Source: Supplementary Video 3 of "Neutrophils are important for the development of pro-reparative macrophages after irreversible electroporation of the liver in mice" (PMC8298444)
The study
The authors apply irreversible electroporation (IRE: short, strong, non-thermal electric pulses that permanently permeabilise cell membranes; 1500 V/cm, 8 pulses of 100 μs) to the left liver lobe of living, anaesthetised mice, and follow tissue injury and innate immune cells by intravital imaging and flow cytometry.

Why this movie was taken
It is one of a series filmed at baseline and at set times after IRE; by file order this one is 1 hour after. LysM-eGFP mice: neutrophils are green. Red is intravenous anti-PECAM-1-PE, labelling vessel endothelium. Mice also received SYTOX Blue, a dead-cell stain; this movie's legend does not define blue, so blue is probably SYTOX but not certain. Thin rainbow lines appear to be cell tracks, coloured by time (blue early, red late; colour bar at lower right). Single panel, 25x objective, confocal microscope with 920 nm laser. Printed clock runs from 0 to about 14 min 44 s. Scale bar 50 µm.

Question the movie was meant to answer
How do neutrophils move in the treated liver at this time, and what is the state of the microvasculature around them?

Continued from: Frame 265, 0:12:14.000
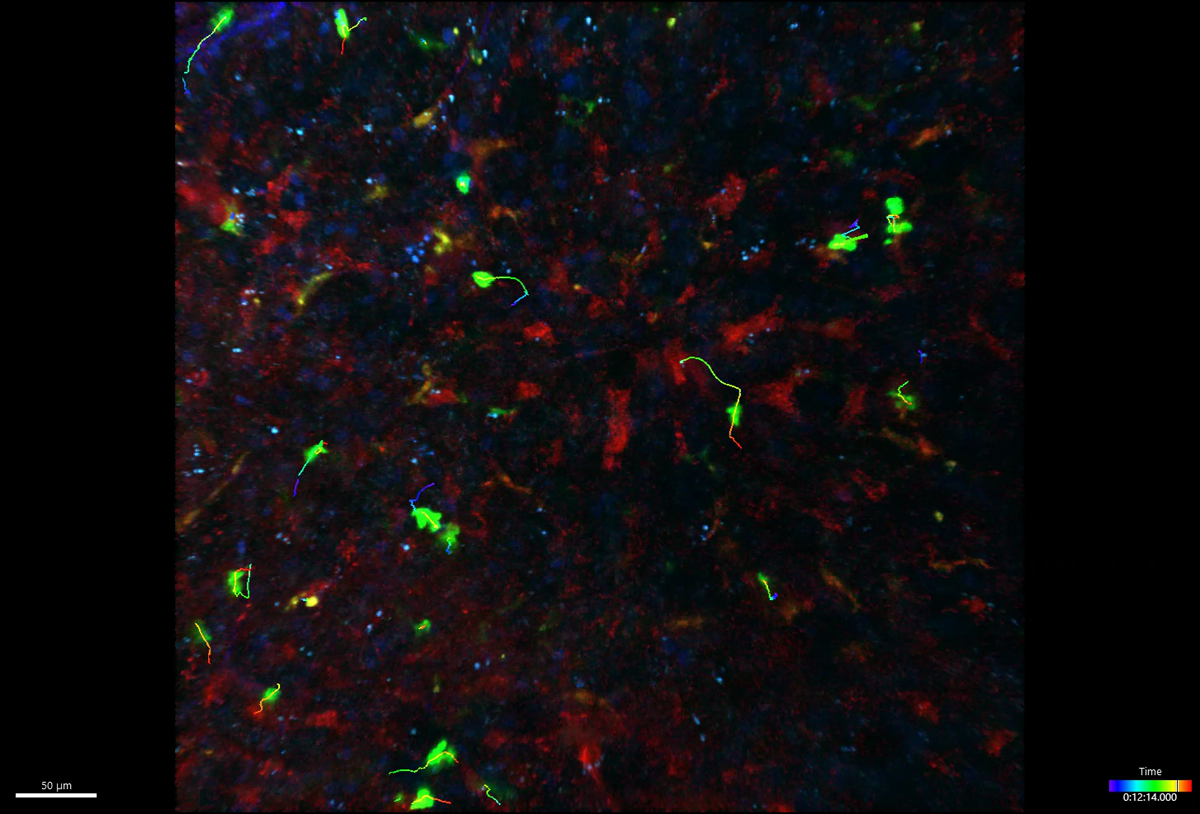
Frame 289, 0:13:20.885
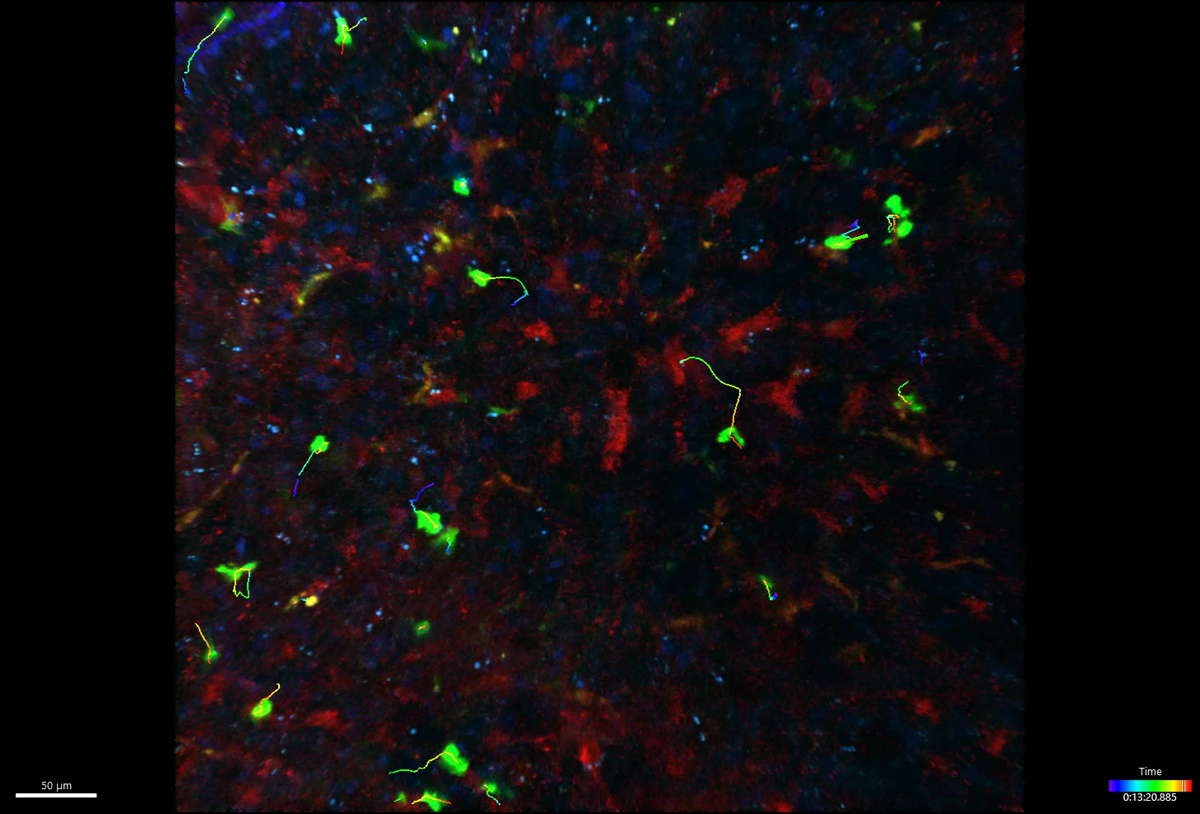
Two neutrophils now spread into forks, probably because each has competing fronts. The central cell covers most of its roughly 13 µm in the first half of the interval, then stops at its track's next bend with two lobes side by side. The cell on the looped track stays fairly compact at first, then pushes out arms to both sides as its bulk shifts about 7 µm. Each may be straddling a sinusoid branch point and sampling both routes, though PECAM-1 outlines no walls there.

The two small cells near the left edge keep a single direction, advancing about 11-14 µm along their tracks (10-12 µm/min). The farther-left cell rounds up, and the upper-left cell shrinks from view near the upper edge, probably leaving the field or the focal plane. The left-of-centre cell and its dimmer neighbour repeatedly meet and part.

The neutrophil over the stained nucleus in the upper left extends a short lobe and draws it in again, while the stained body stays put. Active protrusion argues against its being the dying cell.

PECAM-1 patches keep their layout, and the nucleus-sized probable SYTOX bodies brighten by another tenth.

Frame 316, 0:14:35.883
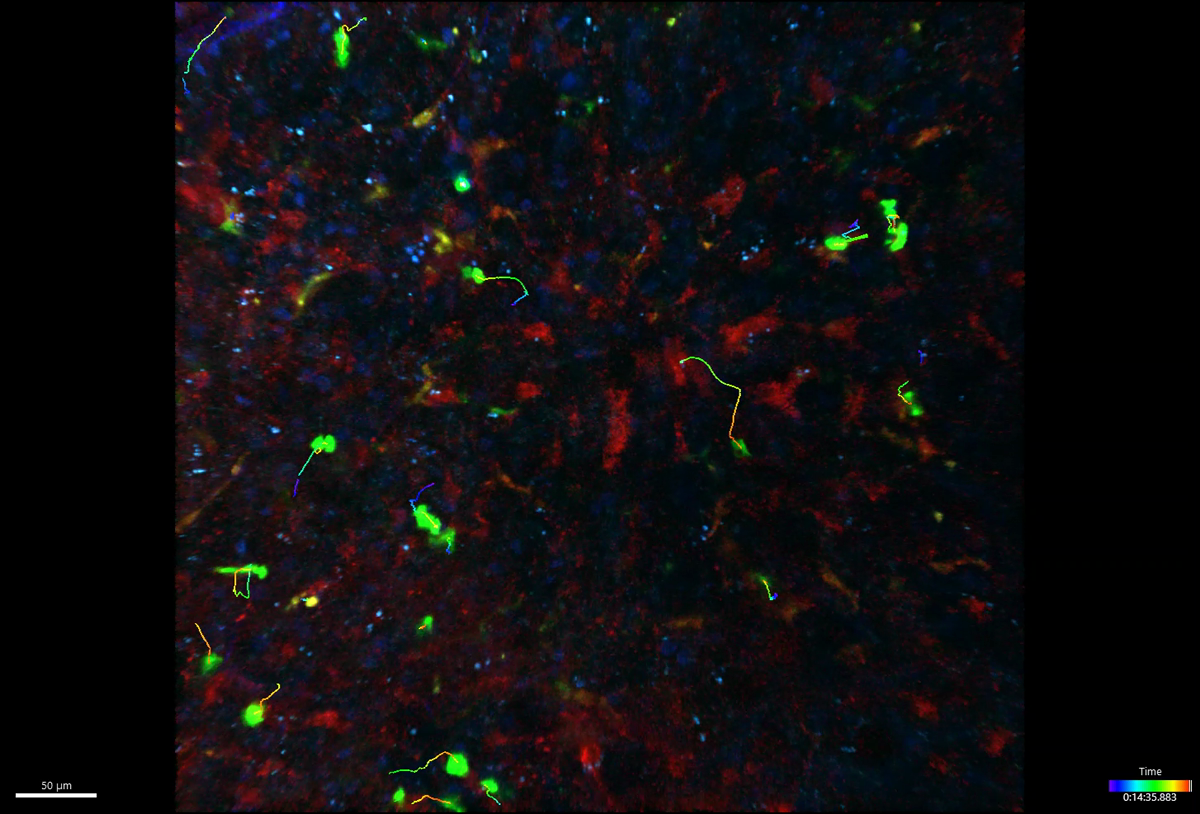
The two forked neutrophils now resolve their competing fronts. The central cell drops one lobe within about 25 seconds, pauses as a compact body, then stretches about 9 µm into the remaining direction while dimming, so it may have shifted slightly in depth. The cell on the looped track is slower: its mass gathers into one arm, leaving the other as a thin rear. One actin front has probably won in each, with contraction beginning to drain the loser.

Near the upper edge, a neutrophil elongates and advances about 11 µm (9 µm/min), while the upper-left cell is gone from view. The two small left-edge cells slow to roughly 4-7 µm and round up. The left-of-centre cell reshapes in place and touches its dimmer neighbour again.

The neutrophil over the stained nucleus rounds up, but its eGFP stays bright right across the overlap and the dye keeps its place. This fits two overlapping objects better than a neutrophil losing its membrane, although engulfed debris cannot be excluded.

PECAM-1 patches keep their layout, and the nucleus-sized probable SYTOX bodies persist, slightly brighter, as local crawling continues.

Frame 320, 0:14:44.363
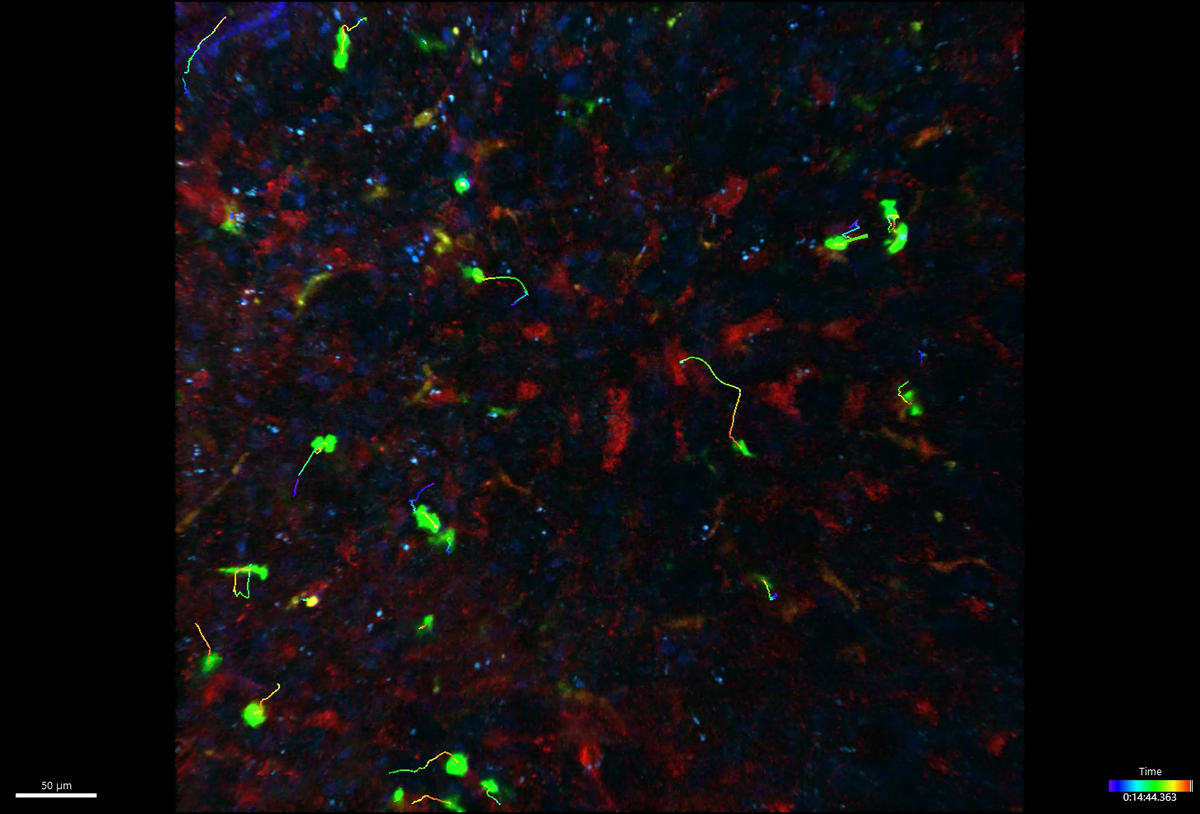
The neutrophils barely move in these last 8 seconds, about one scan interval, but two cells carry on the steps they had begun. The central cell sharpens and brightens again as a tapered spindle, its front reaching perhaps 1-2 µm further, so its dimming was brief and eGFP was not lost. The cell on the looped track draws in its thin arm by roughly 3 µm, supporting the view that this is the losing front, probably being retracted by myosin contraction. The left-of-centre cell only reshapes.

The upper-left neutrophil still overlaps a stained nucleus without losing eGFP.

Over the whole movie, neutrophils survive and crawl in stop-and-go bouts without a shared direction. Around them nucleus-sized probable SYTOX bodies brighten about fivefold, while PECAM-1 patches hold their layout. Many parenchymal cells are therefore probably permeable to dye, whether they failed during the movie or earlier. PECAM-1 is patchy from the start, as in untreated liver, and cannot show whether the vessels still carry blood.

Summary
Neutrophils crawl in liver sinusoids by extending an actin-driven front, then contracting the rear; that is known from other work, and the shape changes here fit it. An hour after IRE, PECAM-1 labels scattered patches over haze from the first frame, and roughly a dozen LysM-eGFP neutrophils are clear. Until about 5 min they mostly probe, reverse or pause; the left-of-centre cell extends a front near 3 min and abandons it by 4 min. From 5:09 more cells step. The curved cell turns a bend by 9:20, and the central cell crawls about 12-13 µm in 41 s by 10:01, turning again by 12:14. Forked cells resolve their fronts by 14:36. About twenty neutrophils are visible at the end, probably through entry from outside the field or other depths. PECAM-1 patches keep their layout. The tissue around them does change: rounded, nucleus-sized probable SYTOX bodies become clear from about 4-5 min and brighten about fivefold by the end, across the whole field. Fixed puncta and PECAM-1 patches do not brighten with them, so focus or gain is an unlikely cause.

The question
The movie partly answers it. Movement is clear: neutrophils are alive and crawl in stop-and-go bouts, in different directions, with steps at roughly 7-19 µm/min. Net travel ranges from little, in the small group, to about 65 µm for the central cell. No swarm forms. Neutrophils also crawl along bent paths in the untreated baseline movie, one at speeds in a similar range, so crawling itself is not a response to IRE. The microvasculature is only partly resolved. PECAM-1 is patchy throughout, but it is patchy at baseline too, so the pattern does not show broken sinusoids. Flow and leak cannot be judged here, nor whether cells lie inside vessels. The study's perfusion movie is captioned as showing patent, perfused vessels 30 minutes after IRE; this movie cannot say whether that still holds at 1 hour.

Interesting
Nucleus-sized probable SYTOX bodies rise from about 40 to about 250 detectable in the field, in both halves. Their size suggests hepatocyte nuclei. The 30-minute movie shows no such rise, and the 2-hour movie, whose legend names SYTOX, starts with many. Cells may be losing membrane integrity late, or dye may be slowly reaching cells permeable since the pulses. In cultured tumour cells, electroporation causes both immediate and delayed death (PMC7154019). Confidence is high for the increase and low for its cause. Giving dye at fixed delays after IRE, with a sham control, would separate the two.

Neutrophils stop at sharp bends and some fork before choosing one arm (11:41 to 14:36). They may be following sinusoids that PECAM-1 antibody does not outline. Confidence is moderate for confinement and low for location. A fluorescent dextran with a matrix label such as collagen IV would show the channels and any flow.

One nearly stationary neutrophil in the upper left overlaps a stained nucleus late. The stained body stays fixed while the neutrophil reshapes over it with eGFP intact, so a dead cell beneath is more likely than a dying neutrophil. Confidence is moderate. Z-stacks would settle it.

